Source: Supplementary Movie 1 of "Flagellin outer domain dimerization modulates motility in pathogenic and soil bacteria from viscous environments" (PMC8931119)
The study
The authors determine cryo-EM structures of flagellar filaments from several bacteria, including enterohaemorrhagic Escherichia coli (EHEC) O157:H7, and ask whether the outer domains of flagellin, on the filament surface, matter for swimming. They compare wild-type cells, a flagellin mutant and other strains.

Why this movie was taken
It is part of the description of filaments on live wild-type EHEC O157:H7 cells, here a cell with two labelled flagellar filaments. Cells were labelled with Alexa Fluor 546 NHS ester, an amine-reactive protein dye, so bright signal is dye and not a reporter of any activity. Laser scanning confocal, 40x water objective, single greyscale panel; cells in diluted LB with or without a little Tween. One frame every 210 ms, 31 frames, about 6.3 s. No clock or scale bar is seen in the two frames checked; original images were 256 pixels for 83.78 µm, but this file appears cropped and its scale is unconfirmed. Red letters added by the authors name discernible filament waveforms: N normal, I intermediate, SC semi-coiled, C curly.

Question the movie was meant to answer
What shapes do the filaments take on a free cell, do they change over time, and how does the cell move meanwhile?

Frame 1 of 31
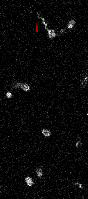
Each EHEC cell swims by turning long helical filaments of flagellin with rotary motors in its envelope, each joined to its filament by a flexible hook. From other work in E. coli, counterclockwise rotation keeps filaments in the left-handed normal form and lets them bundle and push. A switch to clockwise can twist a filament into right-handed semi-coiled or curly forms, because its 11 protofilaments shift between two packing states. The movie asks whether filaments on a free cell change form this way, and how the body moves meanwhile. Motors typically turn many times within 210 ms, so these frames can follow waveform and cell position, but not individual turns.

The dye binds exposed amines, so it marks both the envelope, seen as bright patches or rims, and flagellin. The cell near the top holds one filament extended from its body as a thin, gently wavy line, which the authors class as intermediate (I). Fainter signal on its other side, toward a neighbouring cell, may be its second filament, out of focus or moving. Lower down, a cell with a labelled rim trails a diffuse haze, probably a blurred filament or bundle. Most other cells show only bodies. One frame cannot show swimming or rotation direction.

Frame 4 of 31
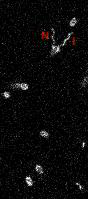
The cell with two filaments swims a little over one body length away from its neighbour in roughly 0.6 s, while its filaments separate, line up and separate again. The signal toward the neighbour was indeed its second filament: it stays with this cell as the gap widens. The authors read one filament as semi-coiled 210 ms after the intermediate form. Flagellin packing may therefore have switched within a frame, but only if this is the same filament, and the body can roll between frames and exchange the pair. The body swings round next, and both filaments seem to merge into one blurred trail behind it, probably a brief loose bundle pushing the cell, though overlap or one filament leaving focus could look the same.

Now they splay apart again, about 45 degrees from each other, one normal and one intermediate, so two filaments on one body hold different shapes. Each has its own motor, so unequal torque or a brief reversal could explain this, but rotation is not resolved, and the merger hides which filament is which. Other cells mostly jiggle or tilt in place, so bulk flow is an unlikely cause of the displacement.

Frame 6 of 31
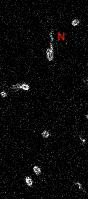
The two-filament cell goes from a splayed state back to a pushing arrangement: within 420 ms the body turns in line with its filament signal and moves about half a body length, leading with the pole opposite the filaments. The outlying intermediate filament disappears first, leaving one faint trail. A single wavy filament then sharpens behind the body, read by the authors as normal. This fits both filaments returning to the normal form and wrapping into a bundle, as counterclockwise rotation would favour. However, the second filament may simply have left the focal plane, so its switch from intermediate to normal is not shown. The body also looks longer than before, probably because it has tilted into the plane.

This is slow compared with the many body lengths per second of freely swimming E. coli, perhaps because thrust is weak or part of the path is out of plane. The cell with the diffuse trail keeps it but barely advances, perhaps because it is stuck to the glass.

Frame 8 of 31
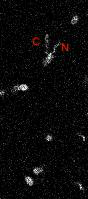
The two-filament cell loses its pushing arrangement: its filaments are splayed apart again, and the authors now read one as curly and the other as still normal. The body turns first, by roughly 30 degrees within 210 ms, as a short stub of the second filament appears beside the normal one. By the next frame that second filament extends well away from the body as a narrow, looped strand.

This resembles a tumble in E. coli, where a single motor switching to clockwise twists its filament into a right-handed form, pulls it out of the bundle and reorients the cell. Here the trigger is a guess, because the second filament was not resolved earlier and could have turned curly while out of focus.

The body still creeps on with its filament-free pole leading, by only about a third of its length, probably because one normal filament gives weak thrust. That pole also fades, so the cell is probably tilting out of the focal plane.

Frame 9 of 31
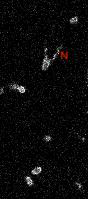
The two-filament cell keeps moving with its filament-free pole in front, about 0.4 of a body length in 210 ms, while its filaments remain splayed at the rear. The filament the authors still read as normal keeps its length and wavy form, so it is probably the main source of thrust, as a left-handed helix turning counterclockwise would push.

The second filament, called curly a frame ago, now shows only as a short strand about half its former reach, and the authors give it no class. It may be changing waveform or tilting out of focus. Its return to normal is not shown, and the two have not rebundled.

The whole envelope rim is now sharp, including the leading pole, so the tilt out of focus I suggested earlier did not continue; the cell is probably rocking as it swims. The cell with the hazy trail only pivots slightly, still consistent with being partly stuck.

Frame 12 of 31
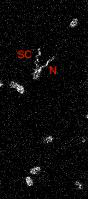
The two-filament cell keeps swimming with its filament-free pole leading, covering about one body length in 630 ms, but most of that comes early and it then slows. The filaments never form a clear bundle: they blur and draw in behind the body, then sharpen and splay again. The authors still read one as normal, but call the other semi-coiled, after curly about 0.8 s ago. If it is the same filament, its flagellin lattice has changed packing again. In other E. coli work, tumbling filaments often go from normal through semi-coiled to curly, so it may have passed through normal unseen.

A right-handed filament turning clockwise still pushes, which could explain why the cell neither reverses nor turns much overall. Diverging thrust may slow it, but rotation remains unresolved.

The other cell's haze now looks as broad and textured as a body, so it is probably a defocused part of that cell or an attached neighbour, rather than filaments as I suggested.

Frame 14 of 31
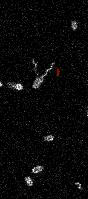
The two-filament cell bends its course by about 45 degrees and then speeds up, its filament-free pole leading by about a quarter of a body length in the first 210 ms step and over half in the next, so its earlier slowing was brief. The faster step ends with the filaments widely splayed, which weakens my idea that diverging thrust was the brake. A change in thrust during the first step probably turned the path, but rotation is not resolved.

The filaments first blur together as the body tips, perhaps a loose, short-lived bundle or just tilt and motion, then separate widely again. The authors now read one as intermediate. It leaves the same side of the rear pole as the earlier normal filament, but that does not identify it: in other E. coli the body counter-rotates about 23 times a second while swimming (PMC12173490), so even this slower cell could roll and exchange the pair between frames. A packing shift within 420 ms is possible, not shown, and tilt could also distort the apparent wave.

The other filament is fainter, wavy and unclassified, so its present form is unknown. Continued forward motion suggests that at least one filament still pushes, without revealing its rotation direction.

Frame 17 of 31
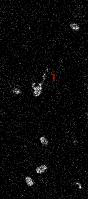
The two-filament cell slows and swings sharply, then swims on along nearly the same course, so this is not a completed tumble onto a new heading. Over two steps its body swings one way by about 30 degrees and then back by roughly 85 degrees, while its centre moves only about a fifth of a body length per step and its filaments fade to a faint blur at the rear. In the last step the body is again lined up with its path and advances by about a third of a body length, its filament-free pole in front.

A failed or very brief tumble could do this, with unequal thrust or a short motor switch. So could wobble: in swimming E. coli, filaments push the counter-rotating body off its axis (PMC6126814), and sparse frames would catch it at different angles. One fainter, wavy filament now reappears, apparently classed as intermediate again. The blur hides whether it kept that form or changed and returned. A short hooked projection beside it may be the base of the second filament, or just the tilted rear envelope.

The hazy neighbour drifts slightly and dims as it leaves focus, weakening my suggestion that it is stuck to the glass.

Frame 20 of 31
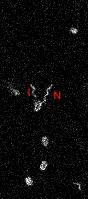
The two-filament cell keeps to its course and swims nearly straight, its filament-free pole leading, covering about 1.25 body lengths in 630 ms, while the dim neighbour beside it hardly moves. Both filaments trail from the rear. They splay, appear to draw together, then splay again without slowing the cell, further evidence that splaying is not the brake.

The authors read one filament as intermediate and the other as normal, both before and after the apparent merger. That pairing suggests no lasting change of flagellin packing over those 420 ms. The convergence may be a brief loose bundle, or simply the body rolling against its motors and turning the pair out of the focal plane, since one filament shrinks to a stub.

The filament called intermediate at the start leaves the same side as the one called normal 210 ms later. Body roll could easily exchange the pair in that time, so a switch is not shown. The second filament's reappearance supports reading the earlier hooked projection as its base.

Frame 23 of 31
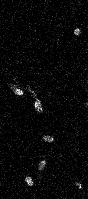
The two-filament cell stops advancing and makes a tumble-like pause. Its centre shifts by only about a fifth of a body length or less per step, with almost no net gain over 630 ms, while its body swings until it lies nearly across the old heading and then lines up in front of its filament signal, roughly 35 degrees from where it started. The pause lasts about as long as the 420 and 630 ms tumbles marked on another EHEC cell in this study.

The filaments lose their wide splay in order: both fade, the one read as normal shrinks to a stub and then disappears, and a single faint trail sharpens behind the body. Unequal thrust or a motor switch could have turned the cell, and the trail may be a loose bundle re-forming. Equally, one filament may have left focus. No waveform is named here, so a packing change cannot be claimed.

A nearby cell without visible filaments turns as much while staying in place, so Brownian rotation or tilt may contribute. The hazy neighbour sharpens again, supporting the view that its dimming was a focus change.

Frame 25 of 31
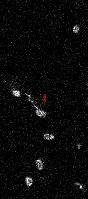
The two-filament cell resumes swimming after its turn: its centre shifts about a quarter of a body length in the first 210 ms and about a third in the next, with its filament-free side leading. The body swings upright by about 20 degrees, then back past its earlier tilt by roughly 60 degrees in projection, while its path bends much less. The body is probably rocking or counter-rotating against its motors as well as turning.

At the first step, the single trail gives way to two splayed filaments, so any bundle was loose and brief. The authors read the upper one as normal; the shorter, kinked one toward the neighbour has no class. At the next step, one long filament remains visible, now read as intermediate. It points the same way as the unclassified filament, so it may be that one, seen more fully in plane, but body roll leaves this open. The other filament has probably left focus or drawn alongside it. A normal-to-intermediate switch is therefore not shown, and the cell's thrust cannot be assigned to one filament.

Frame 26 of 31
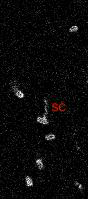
The two-filament cell keeps swimming, its filament-free side leading, and speeds up to about 0.6 of a body length in 210 ms, from about a third in the previous step. It travels obliquely, its long axis about 60 degrees off its path: the body's tilt changes by only about 20 degrees, while the visible filament now trails nearly opposite the path. Thrust from this filament would fit that, although an unseen second filament may contribute.

The authors read this filament as semi-coiled, after intermediate one frame ago. However, it leaves the other half of the body and points about 40 degrees differently. It may be the second filament returning to focus, or the same one moved by body roll and its flexible hook, so a packing switch within 210 ms is possible but not shown. If right-handed and turning clockwise, it could still push.

The hazy neighbour shifts by about a third of its length, no more than its earlier jiggle. Its haze is still as broad as a body, so filaments are not shown there.

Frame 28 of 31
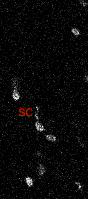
The two-filament cell rocks strongly but keeps drifting onward by about a third of a body length per step, roughly half its previous pace, with its filaments trailing. Its body swings upright by roughly 90 degrees in projection, then about 50 to 60 degrees back, probably by rolling and counter-rotating against its motors. The top cell also turns markedly in place without visible filaments, so Brownian rotation may contribute.

When the body is upright, a long filament read as intermediate leaves one shoulder of the rear pole, with a short stub beside it, probably the second filament's base. One step later, only a filament read as semi-coiled is visible, leaving the stub's side. The recent alternation between these two forms may therefore be two differently packed filaments taking turns in the focal plane, rather than one switching every 210 ms, though body roll leaves their identities uncertain.

The hazy neighbour's trail narrows and swings with its body, which fits attached filaments or a second cell tilted out of focus.

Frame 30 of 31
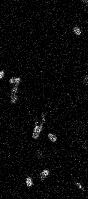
The two-filament cell creeps forward by about a fifth of a body length per step while reorienting. Its body tilt barely changes at first, then swings by roughly 50 degrees in projection, and the body looks longer, probably because it has tilted into the focal plane. Its filaments still trail.

The authors read the visible filament as normal, 210 ms after semi-coiled. It points much the same way and leaves the same end of the body, but its crests are about 0.7 body length apart, close to the roughly 0.8 of the strand called semi-coiled, so the visible wave gives little support for a packing switch. Body roll could also have exchanged the pair. A step later, a fainter unclassified filament leaves one shoulder of the rear pole, with a short spot at the other, probably the second filament's base.

The hazy neighbour's trail now joins two body-sized patches through a wavy segment. This weakens my reading of it as simply attached filaments and suggests two linked or entangled cells.

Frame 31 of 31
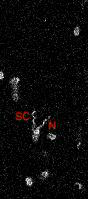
The two-filament cell ends the movie still creeping forward, filament-free pole leading, by about 0.2 of a body length, while its body turns roughly 15 degrees. Both filaments are now sharp together and splayed at the rear pole about 45 degrees apart, the authors reading one as semi-coiled and the other as normal. Their waves do differ, the semi-coiled one having crests about a third closer together. Two flagellin packing states therefore probably coexist on one cell, perhaps because each filament has its own motor and load, although rotation is unresolved.

The semi-coiled filament leaves the shoulder that held only a spot one frame ago, in keeping with that spot as its base, and the normal one leaves the shoulder of the faint filament, but body roll means neither can be traced with confidence. The recent change from semi-coiled to normal may simply have been the pair exchanging places in focus. Across the movie, mixed waveforms and slow, rocking progress are clear, but a lasting tight bundle is never resolved.

The hazy neighbour's two patches stay joined, still consistent with linked cells.

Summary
EHEC swims by turning flagellin helices with envelope motors. From other work, load and rotation direction can shift the protofilament packing and so change the waveform. Here a cell with two filaments travels a path of about nine body lengths in 6.3 s, roughly eight of them net, filaments mostly trailing, while neighbours largely stay in place, so bulk flow is unlikely to carry it. At about 1.2 body lengths per second net it is slow: the fastest wild-type EHEC in this study's phase-contrast movie reach about 9–13.

The visible filament is read by the authors as intermediate at 0 s and as semi-coiled 0.2 s later; normal and intermediate coexist at 0.6 s. A single normal filament trails at 1.05 s, curly beside normal appears at 1.5 s, and semi-coiled beside normal at 2.3 s. The path then bends by about 45 degrees. At about 2.7–3.4 s the cell slows and its body swings by up to 85 degrees, yet it continues on nearly the same course. After a nearly straight run it makes a tumble-like pause at 4.0–4.6 s, with almost no net advance, then moves on with only a small change of course. From 5.0 s it rocks strongly but keeps advancing, ending with semi-coiled and normal filaments splayed together at 6.3 s. Filaments sometimes draw together, but no lasting tight bundle is resolved.

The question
The movie answers partly. By the authors' labels, filaments on a free cell take normal, intermediate, semi-coiled and curly forms, and two forms can coexist (frames 4, 8, 12, 20 and 31). Measured waves broadly agree: crests are about 0.7 body length apart when called normal and mostly about 0.5–0.6 when called semi-coiled or curly, while intermediate ones overlap both. The movie also shows slow, rocking progress with filaments trailing (frames 9, 17, 26 and 31).

The set of visible forms changes over time, but switching of one tracked filament is only possible, not shown. Other E. coli bodies roll about 23 times a second and their bundles about 131 (PMC12173490), so even a slower cell could exchange its filaments between frames 210 ms apart. Line-by-line scanning of a turning helix could also stretch or compress its wave. Apparent switches near frames 26–30 may be two filaments taking turns in focus. Rotation direction and which filament pushes are unresolved. One wild-type cell cannot test the role of flagellin's outer domains.

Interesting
First, the body swings by 50–90 degrees while its path bends much less (frames 14–17 and 25–28). Wobble of a counter-rotating body with off-axis filaments could cause this, and so could brief, incomplete tumbles. Moderately sure of the mismatch, less of the cause; fast three-dimensional tracking could test it.

Second, progress continues while the filaments are splayed and differently packed, for example near frames 14 and 20. Opposite-handed helices could both push if their motors turn in opposite directions, and in simulations a clockwise filament that has switched handedness pushes in a similar direction to the bundle (PMC12173490); or one filament could do all the work. The motion is clear; the mechanism is a guess. High-speed imaging of handedness and rotation, with a CheY deletion that locks motors counterclockwise, would help.

Third, the hazy neighbour ends as two body-sized patches joined by a wavy segment (frames 30–31), perhaps cells linked by entangled filaments, or a late division. Its earlier haze was often as broad as a body, which fits a second cell out of focus. Confidence is low; membrane and flagellin-specific labels, a non-flagellated mutant and longer imaging could distinguish these.

